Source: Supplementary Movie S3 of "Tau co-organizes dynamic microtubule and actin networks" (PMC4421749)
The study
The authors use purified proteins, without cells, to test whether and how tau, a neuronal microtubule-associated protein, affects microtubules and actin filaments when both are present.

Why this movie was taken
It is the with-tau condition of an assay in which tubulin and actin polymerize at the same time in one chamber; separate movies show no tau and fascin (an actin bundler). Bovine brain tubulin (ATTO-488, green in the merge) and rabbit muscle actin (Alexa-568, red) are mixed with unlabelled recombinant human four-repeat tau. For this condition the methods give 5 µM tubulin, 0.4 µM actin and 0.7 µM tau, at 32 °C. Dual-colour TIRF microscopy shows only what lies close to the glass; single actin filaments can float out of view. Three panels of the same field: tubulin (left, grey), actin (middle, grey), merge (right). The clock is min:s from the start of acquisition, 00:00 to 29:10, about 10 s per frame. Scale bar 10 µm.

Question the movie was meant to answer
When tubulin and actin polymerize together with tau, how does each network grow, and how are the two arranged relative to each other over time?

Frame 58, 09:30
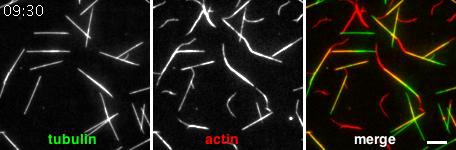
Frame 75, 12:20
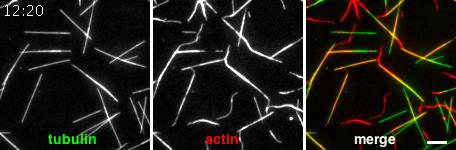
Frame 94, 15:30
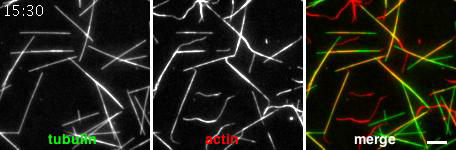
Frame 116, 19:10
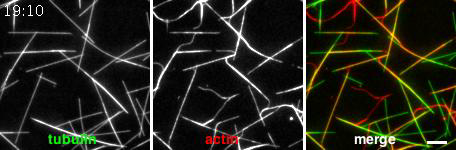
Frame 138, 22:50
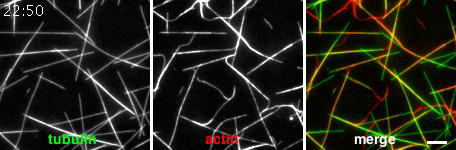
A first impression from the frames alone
A captured actin end stays still for about 8 min beside a brighter tubulin segment, then sends out a thinner extension that closes the gap. Frames: the actin's right end holds almost the same position from about 08:20 to 15:50. From about 16:40 a dimmer extension leaves it, advances at about 0.5 µm/min and meets the short piece by about 22:10. Other guided ends reach about 0.9 µm/min over the same period, and the facing end of the short piece never moves. The actin-free gap lies roughly over the part of this line where tubulin is brightest. That is probably the overlap made when two microtubules rotated into one line by 05:00. Inference: a growing filament end inside the bundle may have travelled hidden until it emerged. Alternatively, tau occupied in microtubule-microtubule contact may be a poor track for actin. Either would mean a visible bundle end is not necessarily a growing end, and that actin growth can depend on local lattice state.

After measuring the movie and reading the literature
A stalled actin end hides a growing neighbour
In one actin bundle on a microtubule, an end that seems to stand still for 8 minutes and then sprout a thin thread is best explained by a second filament that was growing steadily all along, hidden beside it.

Limits first: the full pattern was resolved in one event, on 1 of 5 shafts analysed in this movie, and in 0 of 2 other tau movies. Polarity is not labelled, and not every stalled end was mapped.

Tau ties actin filaments to microtubules and to each other, so one microtubule can carry several filaments. The first reader saw the right end of an actin bundle stand still for about 8 min over a brighter stretch of tubulin, then put out a thinner extension. Two causes were proposed: a growing tip hidden in the bundle, or a stretch of microtubule overlap where actin grows poorly.

The stall and the emergence are real. The visible end is still from 08:10 to 15:50, leaves from about 16:40 and meets the short piece at about 22:10-22:50. The gap does lie on the brightest tubulin. The extension moves at 0.75-0.77 µm/min, not 0.5; other guided ends here reach 0.75-1.00.

A kymograph separates the two ideas. Inside the bright segment a brightness step moves steadily towards the still end, starting from a filament that landed at about 08:10. Its ridge (median 28, minimum 22) exceeds everything else in the segment (maximum 12). The hidden part alone (0.84 µm/min) predicts emergence at frame 101.7; the exposed part alone gives 101.8. The old edge remains afterwards. So here one filament kept growing while its neighbour's end did not. That the inactive end is a pointed end is untested.

The poor-track idea fails for this stall: the tip enters bright tubulin without pausing (0.77, then 0.97 µm/min). Against me, its last stretch is slow (0.63), partly over bright tubulin; a microtubule landing across the path may explain it, n = 1. Both actin ends border the bright zone, so a mild effect on speed or landing is not excluded.

Steps moving over actin-covered microtubule are clear in 5 of 6 candidates on four other shafts, and run both ways on 2 (A, E). But the other stalled edge I examined (A, about 2 min, uniform tubulin) showed no hidden step and left no old edge. It may be a true pause, so hidden growth is not a general rule.

The paper reports guided growth at unchanged speed. Its Fig. 2h already appears to show a dim filament leaving a static bright edge, uncommented in what I read; Figs 3 and 4 add nothing on this. Dim growing ends on fascin bundles are known. This is one clean, largely expected case: a still bundle end need not mean that growth has stopped.

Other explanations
1. Microtubule overlap is a poor actin track (tau occupied). For: the gap coincides with the brightest tubulin, with the static end and the short piece's end at its two borders; the tip is slow (0.63 µm/min) from x 57 on, partly still in bright tubulin. Against: it enters the bright zone without pausing (0.77 before, 0.97 inside, 0.80 over x 52-60), and the pause on shaft A is over tubulin with no local rise. As cause of the 8-min stall: 0.04. A mild effect on speed or landing: not excluded. A map of all stalls against overlaps was not made.
2. A microtubule that lands across the path at x about 60 from about frame 114 slows the tip, which hesitates near 58 in frames 118-122. For that detail only: 0.4; n = 1.
3. A true pause followed by regrowth of the same end. Fits shaft A better than hidden growth does. On the main shaft it is contradicted by the step arriving at the edge on time. About 0.02 there.
4. Sliding of a pre-formed filament. Fixed features and edges do not move. About 0.02.
5. Drift, focus, bleaching, display. Line-following coordinates, ridges in opposite directions on other shafts, and a rise against a falling background speak against it. About 0.01.

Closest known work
Nearest: PMC4421749 (source, opened): same system; Fig. 2h plots a dimmer filament extending past a static brighter actin edge on a microtubule. Left as new: only that the tip is followed inside the bundle before it emerges, in one event.
PMC9479110 (passages read): fascin bundles are parallel and elongate mainly at one end; the growing end is dimmer (there because of labelling), and bundles grow at about half the single-filament speed. Different crosslinker, no microtubule.
PMC10011731 (CLASP2, passages read): actin grows along stabilised microtubules and several filaments accumulate on one; cites the source for tau.
PMC6831992 (Gas2L1), PMC12402178 (anillin), PMC5719408 (tau-actin structure): passages read; none shows a hidden growing tip.

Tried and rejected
Hidden step on shaft A: its edge stays at about 47-48 px from frame 101, when a piece landed, to about 114; levels at x 41-46 show no rise at the back-extrapolated passage times, and the old edge is gone by frame 125. I therefore no longer count A as a repeat.
Shaft C right-moving step: median 26 against a 99th percentile of 36 elsewhere, minimum -6; dropped. A second C track was dropped (r.m.s. 1.24 px).
Slowing over bright tubulin: none on entry; slower from x 57. Segment speeds of a comparison tip (C left) range 0.75-0.99, so 0.63 is somewhat outside this scatter.
The first actin's left end as a polarity test: confounded by rotation before frame 49.
S4 speed (0.46 µm/min with the 5 µm bar of the legend) was not used: the same-looking field in Fig. 2a carries a 10 µm bar. S4/S5 red channels leak some tubulin and are compressed, so faint hidden steps could be missed. S2 and S6 were not opened.

